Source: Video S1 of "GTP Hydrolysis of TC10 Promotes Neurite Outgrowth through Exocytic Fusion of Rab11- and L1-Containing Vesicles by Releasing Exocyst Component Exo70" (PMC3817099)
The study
The authors use FRET biosensors, knockdown and live imaging in neuronal cells (rat PC12 cells, mouse N1E-115 neuroblastoma cells, rat hippocampal neurons) to ask how TC10 activity and TC10-carrying vesicles contribute to neurite growth.

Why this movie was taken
It is part of the basic description of TC10 activity at the plasma membrane. PC12 cells, which grow neurites in nerve growth factor (NGF), express Raichu-TC10/K-RasCT, a TC10 activity sensor targeted to the plasma membrane. They had 50 ng/ml NGF for 24 h before imaging. Single panel: widefield FRET/CFP ratio in intensity-modulated display. Hue gives the ratio, in eight colours from red (high, more active TC10) to blue (low, less active); brightness gives mean FRET and CFP intensity, so dim pixels carry little signal. One frame every 2 min for 1 h; printed numbers are elapsed minutes. The caption mentions a 5 µm bar, but none is evident in the first and last frames.

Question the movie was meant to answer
How is TC10 activity at the plasma membrane distributed across NGF-treated cells and their neurites, and does it change over time or with movement of the cell edge?

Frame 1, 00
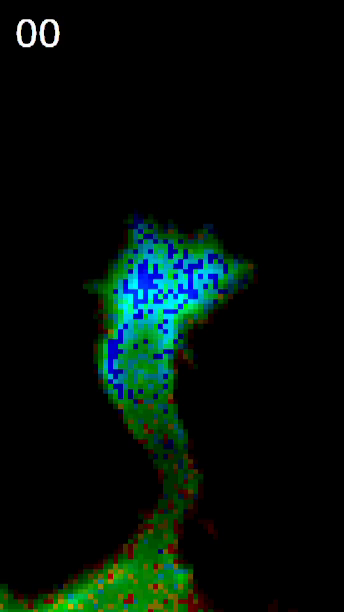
This PC12 cell has spent a day in NGF, whose receptor TrkA drives it toward a neuron-like state, and it has extended a neurite from the cell body. The soma lies at the bottom edge, a narrow curved shaft leaves it, and the shaft ends in a broad growth cone with short pointed protrusions, probably filopodia.

Neurite growth needs actin-driven protrusion and new membrane delivered by exocytosis. TC10 is a molecular switch, turned on by GEFs that load GTP and off by GAPs that promote hydrolysis. In other work, GTP-bound TC10 binds the exocyst subunit Exo70 and helps bring vesicles to the plasma membrane. The sensor's K-Ras tail holds it at that membrane, so its ratio reports the local GEF–GAP balance there, not where endogenous TC10 or its vesicles are.

At the start, TC10 activity is uneven along the cell: lowest in the growth cone and adjoining swollen neurite, intermediate in the shaft, and intermediate to higher in the soma. Low activity at the tip could mean strong GTP hydrolysis there, perhaps coupled to vesicle fusion, or weak GEF activity; one frame cannot distinguish them. The cone's rim reads somewhat higher than its centre, but its dim signal makes that ratio less certain. Whether the tip is advancing is still unknown.

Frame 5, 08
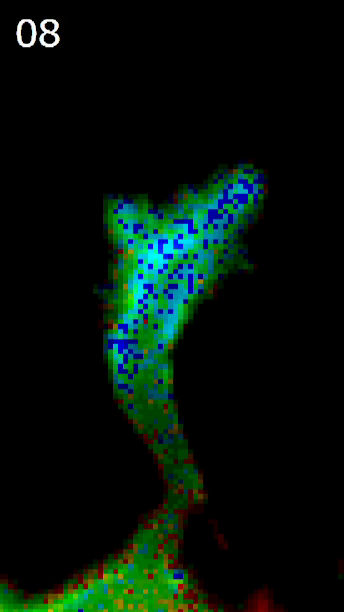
The growth cone is advancing, which settles the earlier question about its tip, and it is reorganising as it goes. It jumps forward in the first two minutes, hesitates, then channels growth into one finger-like lobe, while the side protrusion beside it shrinks to a small spike. A shorter second lobe fills out on the opposite side by minute 8. Probably local actin polymerisation, driven by Rac and Cdc42, sustains the winning lobe while contraction or weak adhesion lets the other collapse. The cone narrows as the lobe lengthens, so existing membrane and cytoplasm may be redistributed as well as new membrane added.

TC10 activity stays low in the cone, and the new lobe reads low almost to its tip, while shaft and soma remain higher. Protrusion therefore does not require a visibly high TC10-GTP level at the advancing membrane. This is compatible with rapid GTP hydrolysis there, but weak GEF activity would look the same.

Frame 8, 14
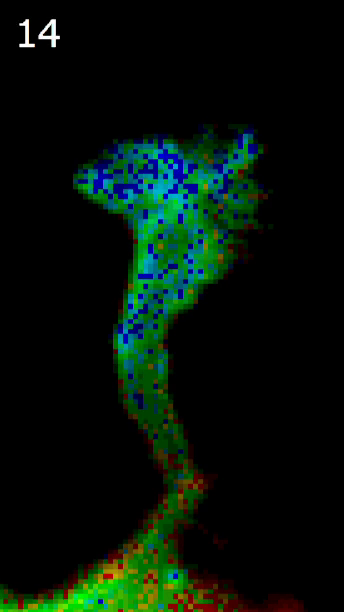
The growth cone has given up its single leading lobe and is exploring on a broad front. By minute 10 the finger breaks up into several pointed protrusions, and by 12 these have merged into a wide, thin fan that carries the front forward. The neurite's footprint is then over a third larger than at the start, but its total sensor signal is only about 15% higher, so the fan is mostly existing membrane and cytoplasm spread thinner. Advance then stalls, and by 14 the membrane mass has shifted into a thick lobe on the opposite side, while the former leading side becomes dim and ragged around one remaining spike. The lobe I called winning was therefore only a brief leader. Probably branched actin spreads the fan, and differences in adhesion and contraction decide which sectors persist. The shaft barely moves, but a small pointed bump appears on its lower bend by 14.

TC10 activity in the cone's interior drifts toward intermediate as it spreads; its brightest parts show this too, so thinning alone does not explain it. The lowest ratios reappear at the front at 12 and fill the new lobe at 14. Low activity thus seems to move with the thick, extending sectors, suggesting local, minute-scale GEF–GAP control rather than a fixed zone.

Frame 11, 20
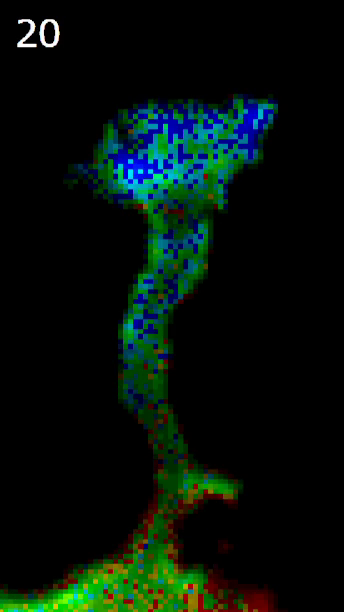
The growth cone resumes its advance and then consolidates. By minute 16 the lobe favoured at 14 has shortened, and the front rebuilds on the previously ragged side. Both sides extend at 18; by 20 the far lobe has shrunk to a faint remnant, the foremost tip has slipped back slightly, and the gap between them has filled into one compact cone. Behind it the swollen neurite narrows into a shaft and loses sensor signal as the cone gains it, probably as contractile actin and bundling microtubules turn rear growth cone into neurite.

A side protrusion also grows from the lower shaft, from a small bump at 14 to a thicker process at 20. It may become a branch, but could still retract.

TC10 activity in the far lobe follows its motion: it rises as the lobe shortens at 16, falls to its lowest as the lobe re-extends at 18, and rises again as it collapses at 20, while the adjoining cone stays low. This supports a link between low activity and extension at the tip, though in few pixels. Yet the side protrusion grows at intermediate to higher activity. Position along the neurite probably sets the basic level, through differing GAP or GEF activity, with smaller local dips where the cone extends.

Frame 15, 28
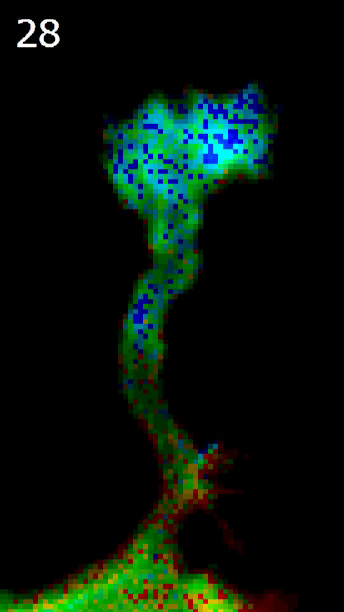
The growth cone edges forward by splitting and rejoining. By minute 22 the faint lateral remnant has become a lobe on a thin neck, while the main cone pushes ahead. The lobe thickens at 24, is drawn back against the cone by 26, and at 28 both form one broad, two-lobed cone with a ragged front. The front peaks at 26, then slips back, so net gain is small. Probably adhesion briefly held the lobe out before actomyosin tension pulled it in. The neck behind the cone narrows, supporting the earlier idea that rear cone becomes shaft.

The side protrusion thins instead of consolidating, and by 28 is a short base bearing fine spikes, probably filopodia, so a branch looks less likely. Its high ratios there are dim and uncertain.

TC10 activity in the lobe is lowest as it fills at 24, then rises stepwise as it is drawn back at 26 and absorbed at 28. The leading part of the cone also rises slightly, and the whole cone stays well below the soma. The lobe again shows the small link between low activity and extension, laid over a larger difference between tip and soma.

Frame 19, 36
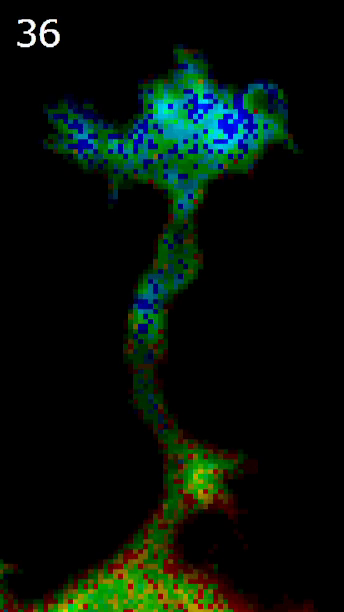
The growth cone advances again and pulls forward off its rear, while one flank probes sideways. That flank shoots out by minute 30 as a thin-necked, dim lobe, draws back by 32, thickens at 34 and re-extends by 36, now on a broader base. The main front gains most between 32 and 34 and ends in a pointed lead protrusion, with a curled, loop-like edge beside it, perhaps a folding ruffle or bent filopodia. The neck behind narrows further, probably as actomyosin tension gathers it into shaft.

The lower side protrusion refills from a thin web at 30 to a pointed process at 32 and a compact swelling by 34–36, so my doubt about a branch was premature.

TC10 activity stays low in the main cone and in the flank lobe, most clearly as it thickens at 34. The side swelling dips briefly at 34, then returns to intermediate–high. The soma has meanwhile crept upward since the start, with roughly twice as much of it in the higher ratio classes, without a loss of brightness. Growth near the soma and at the tip therefore occurs at different TC10 activity levels, and the soma can shift while the tip does not, which favours separately set regional balances of GEF and GAP activity.

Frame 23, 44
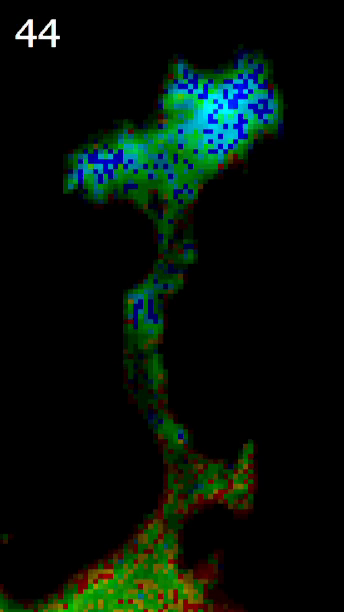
The growth cone divides its material between two flanks and makes almost no net advance. Its pointed lead protrusion is gone by minute 38, and the centre thins by 40 as the forward flank and the opposite lobe gather mass. That lobe swings rearward, then rejoins the cone on a broad base by 44, when the front, now two-pronged, regains its minute-36 position. Probably actomyosin tension between two adhesions pulls against each flank's protrusion. The neck behind thins again, probably stretched between the cone and the anchored shaft.

The lower side protrusion lengthens as its swelling moves outward, forks at 42, and by 44 has a thin stalk with a splayed end resembling a small growth cone, which strengthens the case for a branch.

TC10 activity is lowest in the forward flank and intermediate in the thin centre at 40. The opposite lobe rises for a moment as it swings rearward at 40, though it is still bright, and is low again by 42–44. Position alone is therefore not enough, although dim pixels in the centre are less reliable. The side process stays intermediate–high.

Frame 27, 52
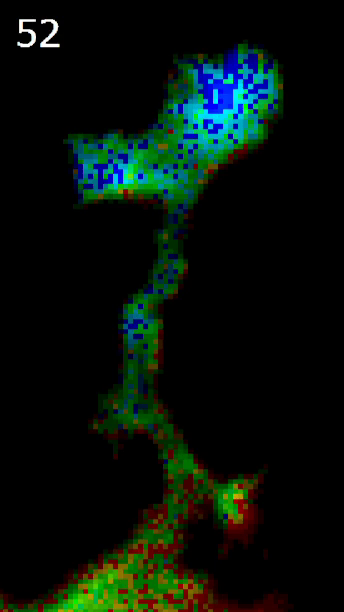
The growth cone holds its ground while a new protrusion starts on the shaft. Its front rounds into a fan by minute 46, bristles with short spikes at 48–50, then gathers into a compact lobe at 52, only slightly ahead of minute 44. The opposite lobe spreads, contracts to a rounded mass at 50, and re-extends with a squared end by 52, probably as adhesion and actomyosin tension trade dominance.

The side process thickens at 46, then shifts its mass outward until a spiky bulb sits on a thin stalk, supporting a young branch. By 52 the shaft above it has abruptly put out a thin web with fine spikes on the opposite side, so remodelling is no longer confined to the tip and first process.

TC10 activity stays low in both cone lobes through retraction and re-extension, with the lowest patch inside the leading lobe at 52. The side process dips at its base at 46, then returns to intermediate–high; the new web is intermediate but dim. Protrusion again occurs at differing TC10 activity levels.

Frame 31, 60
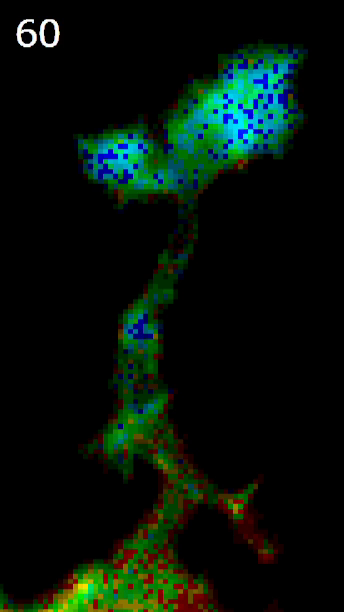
The neurite ends the hour with three active sites. The growth cone's leading lobe spreads sideways and slightly forward, its front turning ragged by minutes 56–58. The opposite lobe bunches up at 54, slims at 58 and is compact again by 60, when a deeper cleft separates the two. The neck behind is fainter and thinner, probably from continued tension.

The shaft web breaks down at 54 to a dim fringe and a small curl whose link to the shaft is too faint to see. It regrows at 56, becomes a stalked, spiky fan at 58 and ends as a thicker triangular web. The first branch thickens by 56, then forks and sends out a long, thin extension while its bulb shrinks, so it probably grows partly by drawing on that bulb.

TC10 activity in the leading lobe rises slightly from its minute-52 low but stays well below the soma. The web is intermediate, with a low patch in its fan at 58; the branch extension reads high but dim. A stationary shaft swelling also stays low, while the soma holds its raised level. Overall, a coarse low-tip, higher-soma pattern outlasts repeated remodelling, with local exceptions, suggesting regional GEF–GAP balance rather than a switch tied to each protrusion.

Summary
In NGF, this PC12 cell builds its neurite by combining protrusion at the growth cone with remodelling of the shaft. The cone sends out a finger-like lobe by 8, spreads into a fan at 12, shifts its mass to the opposite side by 14, and rejoins as a two-lobed cone at 28. It makes nearly all its advance by 36; two lobes are separated by a cleft at 60. The neurite's footprint grows by over a third in the first 12 minutes, then changes little. The region that first held the rear of the cone loses almost nine-tenths of its sensor signal as the tip gains it, while the neurite's total rises only modestly. The cone thus largely carries its membrane and cytoplasm forward, leaving a thinning neck, probably under tension.

From 14, the proximal shaft sprouts a side process that thins, refills and forks by 60. A second web appears at 52. Probably Rac/Cdc42-driven actin, adhesion and actomyosin tension decide which protrusions persist.

TC10 cycles between GTP and GDP under GEFs and GAPs; in other work its GTP hydrolysis promotes exocytosis and neurite outgrowth (PMC11617994). Its activity at this plasma membrane stays low in the cone while the soma, already higher, slowly rises.

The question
The distribution is clear for this cell: TC10 activity is lowest in the growth cone, mostly intermediate in the shaft, and intermediate to higher in the soma (00, 28, 44, 60). Dimmer pixels read higher within each region, and ratios at weak edges are prone to artefact (PMC8418531), but cone and soma still differ at matched brightness. In the authors' movie of NGF addition, another cell also reads lower in its extending end than at its rear.

Over time, the soma rises gradually, mostly in the first 36 minutes, and the cone fluctuates without a comparable shift. Movement has a modest average effect: cone edges that advanced over the preceding two minutes read about a third of a colour class lower than edges that withdrew, at similar brightness. The far lobe shows this at 16–20 and 22–28. It is not a rule: both lobes stay low through retraction (50–52), and the side process grows at intermediate–high ratios (36–44). Tip or soma position matters more. The movie has no sensor control and cannot separate strong GAP from weak GEF activity, or show that TC10 drives the motion.

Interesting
1. A swelling in the middle shaft keeps a low-TC10 patch in nearly the same place (14, 28, 44, 60) after the cone moves on, lower than adjacent shaft of equal brightness. It could be a membrane domain left behind, or a site of local GAP activity or vesicle fusion. Persistence: fairly sure; cause: a guess. Test: image the sensor with vesicle, exocytosis and GAP markers.

2. The soma's TC10 activity rises while the cone hardly changes and soma brightness holds. Uniform bleaching would not predict this, so the soma's GEF–GAP balance may be shifting as the neurite grows; a slow focus or shape change is possible. The rise is clear, its cause uncertain. Test: repeat with a GTPase-dead sensor and several neurites.

3. The cone repeatedly splits into lobes while its neck thins, ending with two lobes on a slender link. This may be tension between separate adhesions, or the start of bifurcation; sensory growth cones pull inward from their sides toward the neck (PMC4624864). The morphology is clear; the mechanism is uncertain. Test: follow longer with microtubule and adhesion markers, cut the neck by laser, or inhibit myosin II.

